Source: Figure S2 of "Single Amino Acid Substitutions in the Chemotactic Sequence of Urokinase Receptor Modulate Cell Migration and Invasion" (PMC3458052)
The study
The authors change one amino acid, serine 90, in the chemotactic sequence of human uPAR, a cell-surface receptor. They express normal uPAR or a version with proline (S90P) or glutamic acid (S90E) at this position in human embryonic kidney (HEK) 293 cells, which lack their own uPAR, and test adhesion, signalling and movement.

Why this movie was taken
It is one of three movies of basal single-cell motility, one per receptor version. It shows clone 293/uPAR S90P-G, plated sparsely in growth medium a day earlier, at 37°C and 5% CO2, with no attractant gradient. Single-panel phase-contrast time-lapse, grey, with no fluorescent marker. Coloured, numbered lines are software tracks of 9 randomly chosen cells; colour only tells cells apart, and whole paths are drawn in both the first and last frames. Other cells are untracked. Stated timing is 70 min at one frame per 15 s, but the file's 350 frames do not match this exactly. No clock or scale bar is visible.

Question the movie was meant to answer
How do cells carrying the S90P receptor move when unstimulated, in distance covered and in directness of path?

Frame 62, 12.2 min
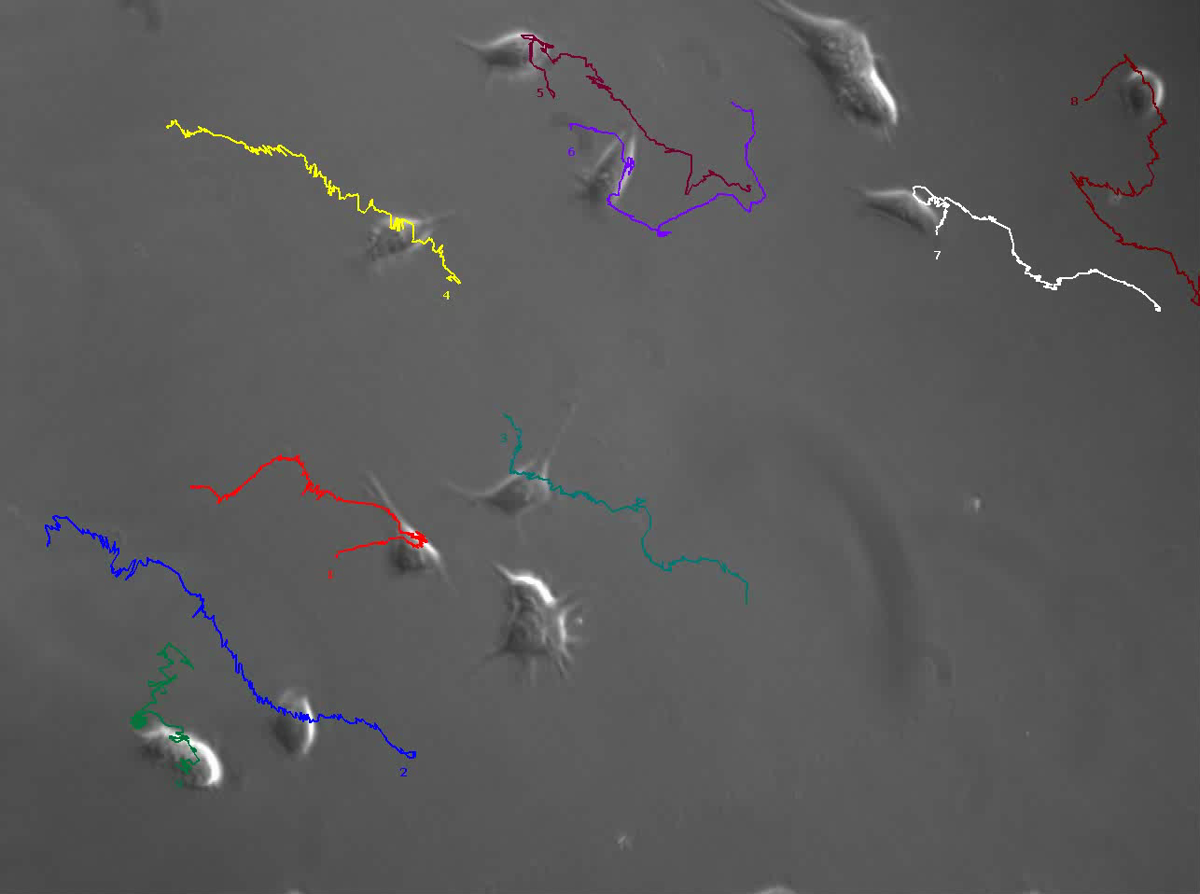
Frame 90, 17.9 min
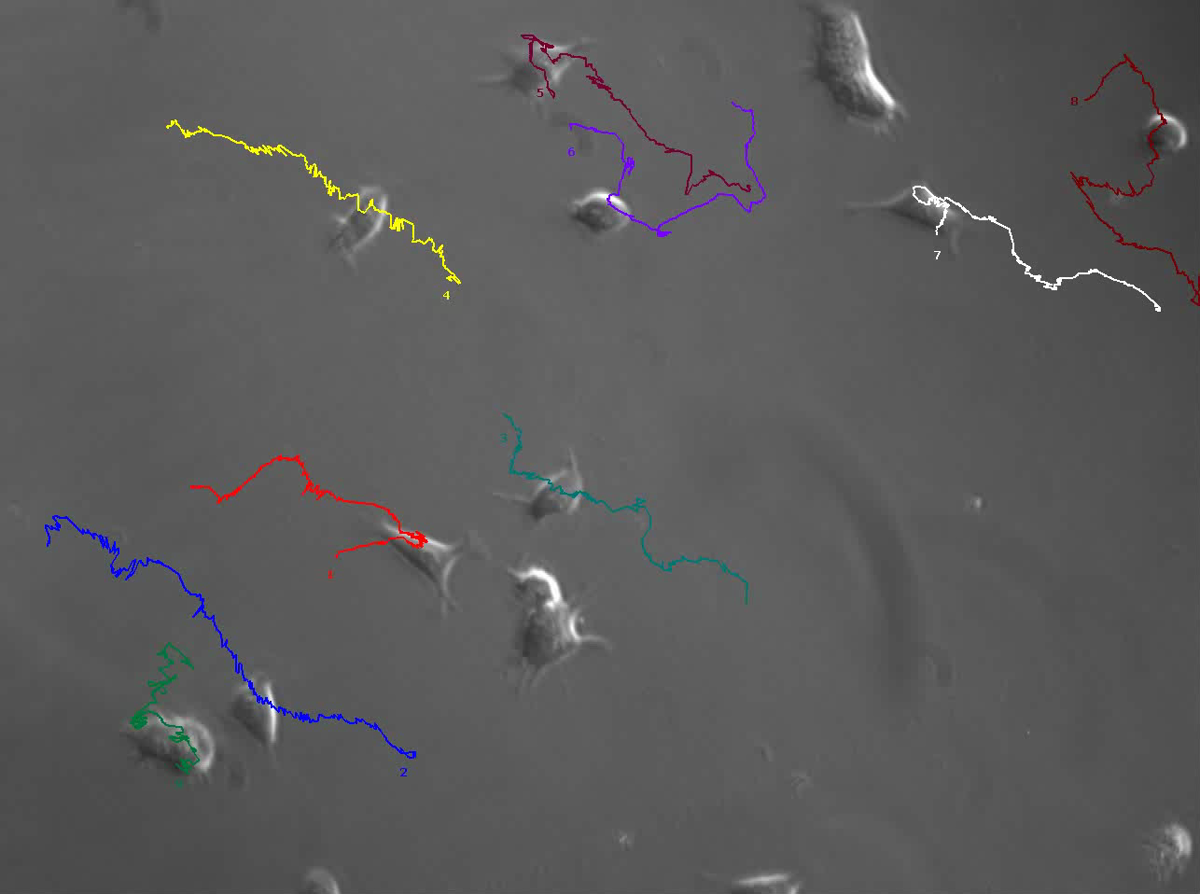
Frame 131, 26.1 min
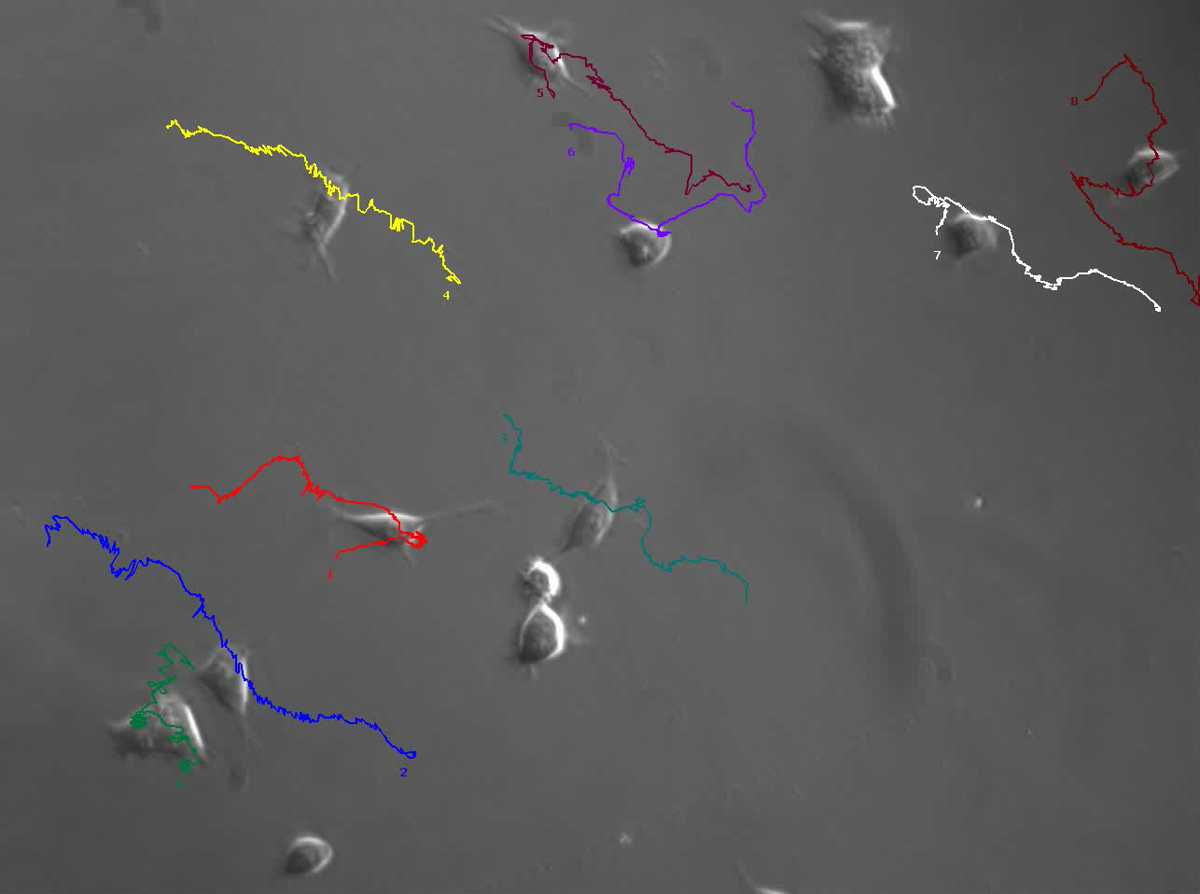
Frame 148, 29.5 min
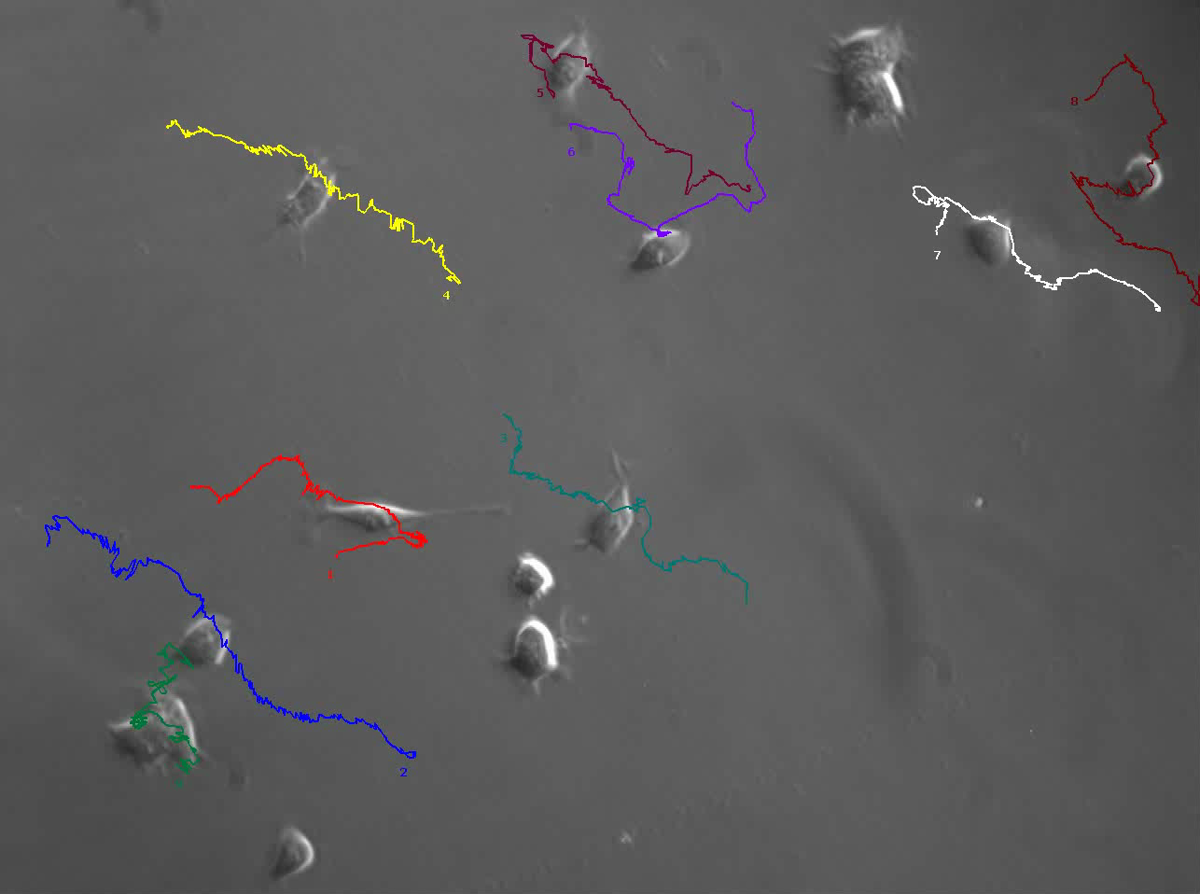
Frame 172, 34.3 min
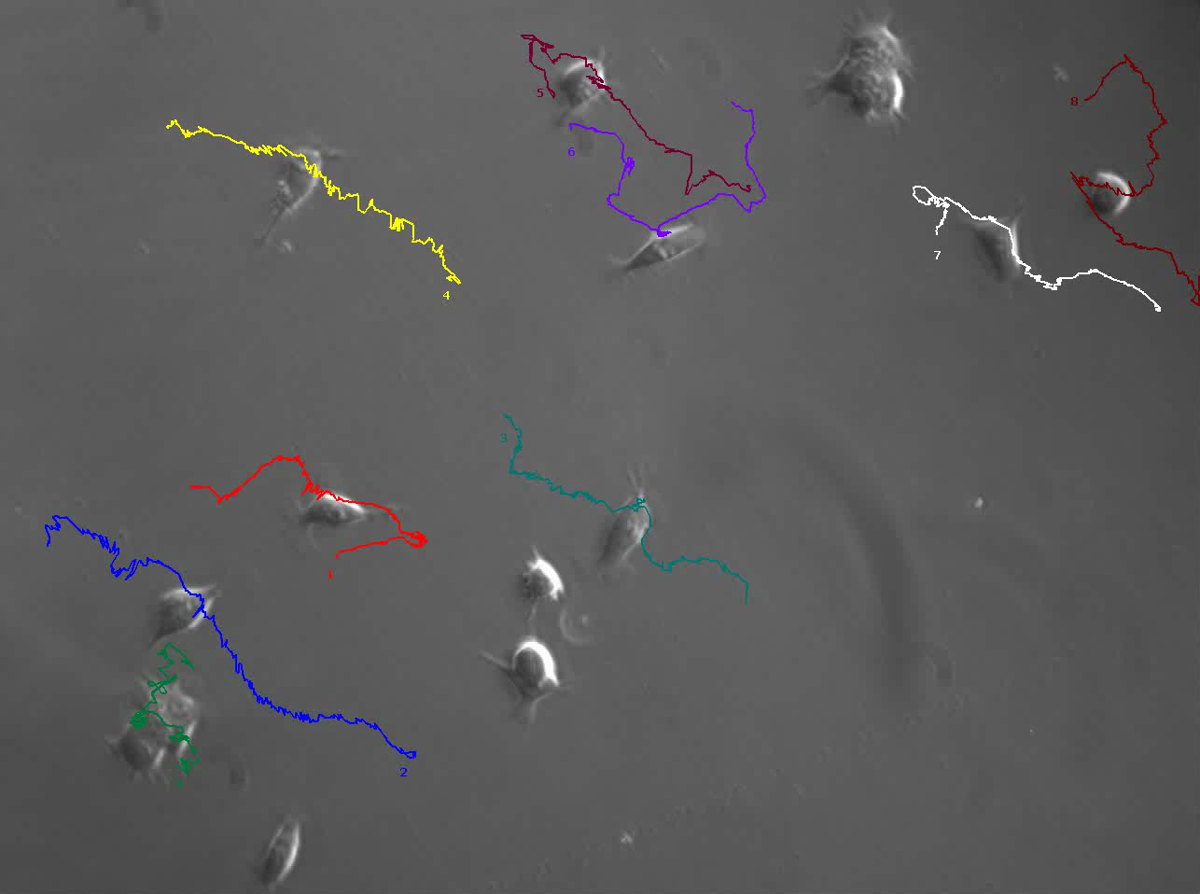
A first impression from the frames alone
A spread body separates into two unequal cells without first rounding. Seen: from about 15 min a small granular upper lobe and a larger, smoother lower lobe form. A waist narrows to a neck, which breaks by 28.7 min. The upper part then stays small, round and spiky to 70 min, while the lower part extends processes again and re-spreads. Known: a dividing adherent cell usually rounds first and gives similar daughters that re-spread together. Inference: two overlapping cells letting go fits best. Adhesive division without full rounding, extrusion of a dying neighbour, or a cell pulling itself in two are alternatives. The last would be the most unusual.

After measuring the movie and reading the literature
Touching cells part; one may then divide
A lumpy body that seems to split in two is best read as two touching cells letting go of each other, after which the larger one pinches again in what may be an ordinary division, though the chromosome signs of division were not seen.

What cannot be shown comes first. Two nuclei or a boundary in the starting body would prove two cells; neither is resolved. Separating chromosome bars would prove that the lower part later divided; they were looked for and not seen.

The first reader saw a spread body become two unequal parts without first rounding. The pixels confirm it for this one body. The neck is about 14 px wide at frame 142, 5 at 144 and 3 at 146, and two objects remain to the end. No splice, duplicate frame or drift accounts for it.

The reader's preferred reading, neighbours letting go, remains the best. The body looks two-lobed well before the waist forms: the upper lobe has its own bright arc from frame 1 and a crease beneath it by frames 50-70. In the S90E movie, one group of cells with visible nuclei makes the same neck and parts at frames 165-168. In this movie, tracked cells 5 and 6, certainly two cells, make a similar waisted pair. Not every joined pair parts: another S90E pair stays in contact through 200 frames. One cell tearing in two is not excluded.

The reader missed a later event. After parting, the lower part compacts, then a bright cleft appears between two dark lobes from about frame 212 and persists, while two non-dividing cells show no lasting cleft. Division is the likeliest reading, at about 60%. Against it, both wild-type divisions show a plate or separating bars and this cell does not; it rounds incompletely, keeps moving, and its lobes are still joined at frame 350. An automatic width test failed on its positive control. If it was division, the split 13 min earlier could hardly have been one too; otherwise that argument falls.

The upper cell stays small and spiky but neither shrinks nor fragments, so death is not shown. Whether rounding freed the neighbours is untested.

The source paper uses these movies only for path length and directness, and reports reduced cell contact with uPAR. Partial detachment at division is established. The lower cell's movement of about 55 px, against about 4 and 6 px in one wild-type and one S90E mitotic cell, is a weak lead from one cell. The finding is ordinary and scored low.

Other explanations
1. One cell, perhaps multinucleate, pulls itself in two: about 13%. For: no boundary or paired nuclei at frame 1. Against: early separate arcs and crease; S3 gives the same shapes from separate cells.
2. First event is cytokinesis without rounding: about 5%. For: dumbbell and neck. Against: no rounding before it, unequal parts, slow waist; stronger only if the lower part later divided.
3. Sisters from an earlier division cut a late bridge: about 7%. Against: same conditional argument; birth not filmed.
4. Release of a dying neighbour: may co-occur, about 5% as the cause. For: upper part small and spiky for 200 frames. Against: area steady at 1900-2200 px, spikes keep changing.
5. Second constriction is not mitosis but a squeezed interphase shape, a failed division, or two further cells in a three-cell cluster: about 40%. For: no separating bars, incomplete rounding, movement, lobes stay joined. Against: compaction and persistent cleft.

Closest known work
Nearest opened: PMC7614879 (passages read). MCF10A cells round, partly detach, keep retraction fibres and re-spread after division; Ras breaks the fibres. Same: compaction, fibres, re-spreading. Differs: cell type, oncogene, proven mitosis, no parting neighbour.
PMC5505699 (opened, passages): mitotic de-adhesion and rounding change how a dividing cell meets a neighbour. Differs: it enters the neighbour; here they part.
PMC11394378 (opened, passages): review of non-mitotic budding of giant polyploid cells, the analogue of rival 1. Differs: giant cells.
PMC9106588 and PMC10165398 (abstract openings only): adhesion loss at mitotic entry; interphase rounding after partial adhesion loss.
PMC3458052 (source, opened): uPAR reduces cell-cell contact.
Left as new: nothing established; only the movement lead in novel_case.

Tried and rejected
Automatic furrow width stayed near 30 px even in the obvious wild-type division, so it cannot test the second furrow. Interior brightness profiles detect the wild-type division (contrast about 12-32 at frames 218-246, none at most earlier frames), but in the S90P cell they find a cleft without separating bars. My earlier claim of a 15-frame bar-to-furrow match with wild type is withdrawn: at frame 208 the profile contrast is only 2, so the pale band at 204-210 is not secure. Segmentation could not count cells before the break; area sums are not volumes. Splices, duplicates and drift excluded for the break. Searches for spontaneous splitting of one adherent cell returned mostly reviews and therapy-induced giant cells; search 34 for migration in mitosis found nothing close.

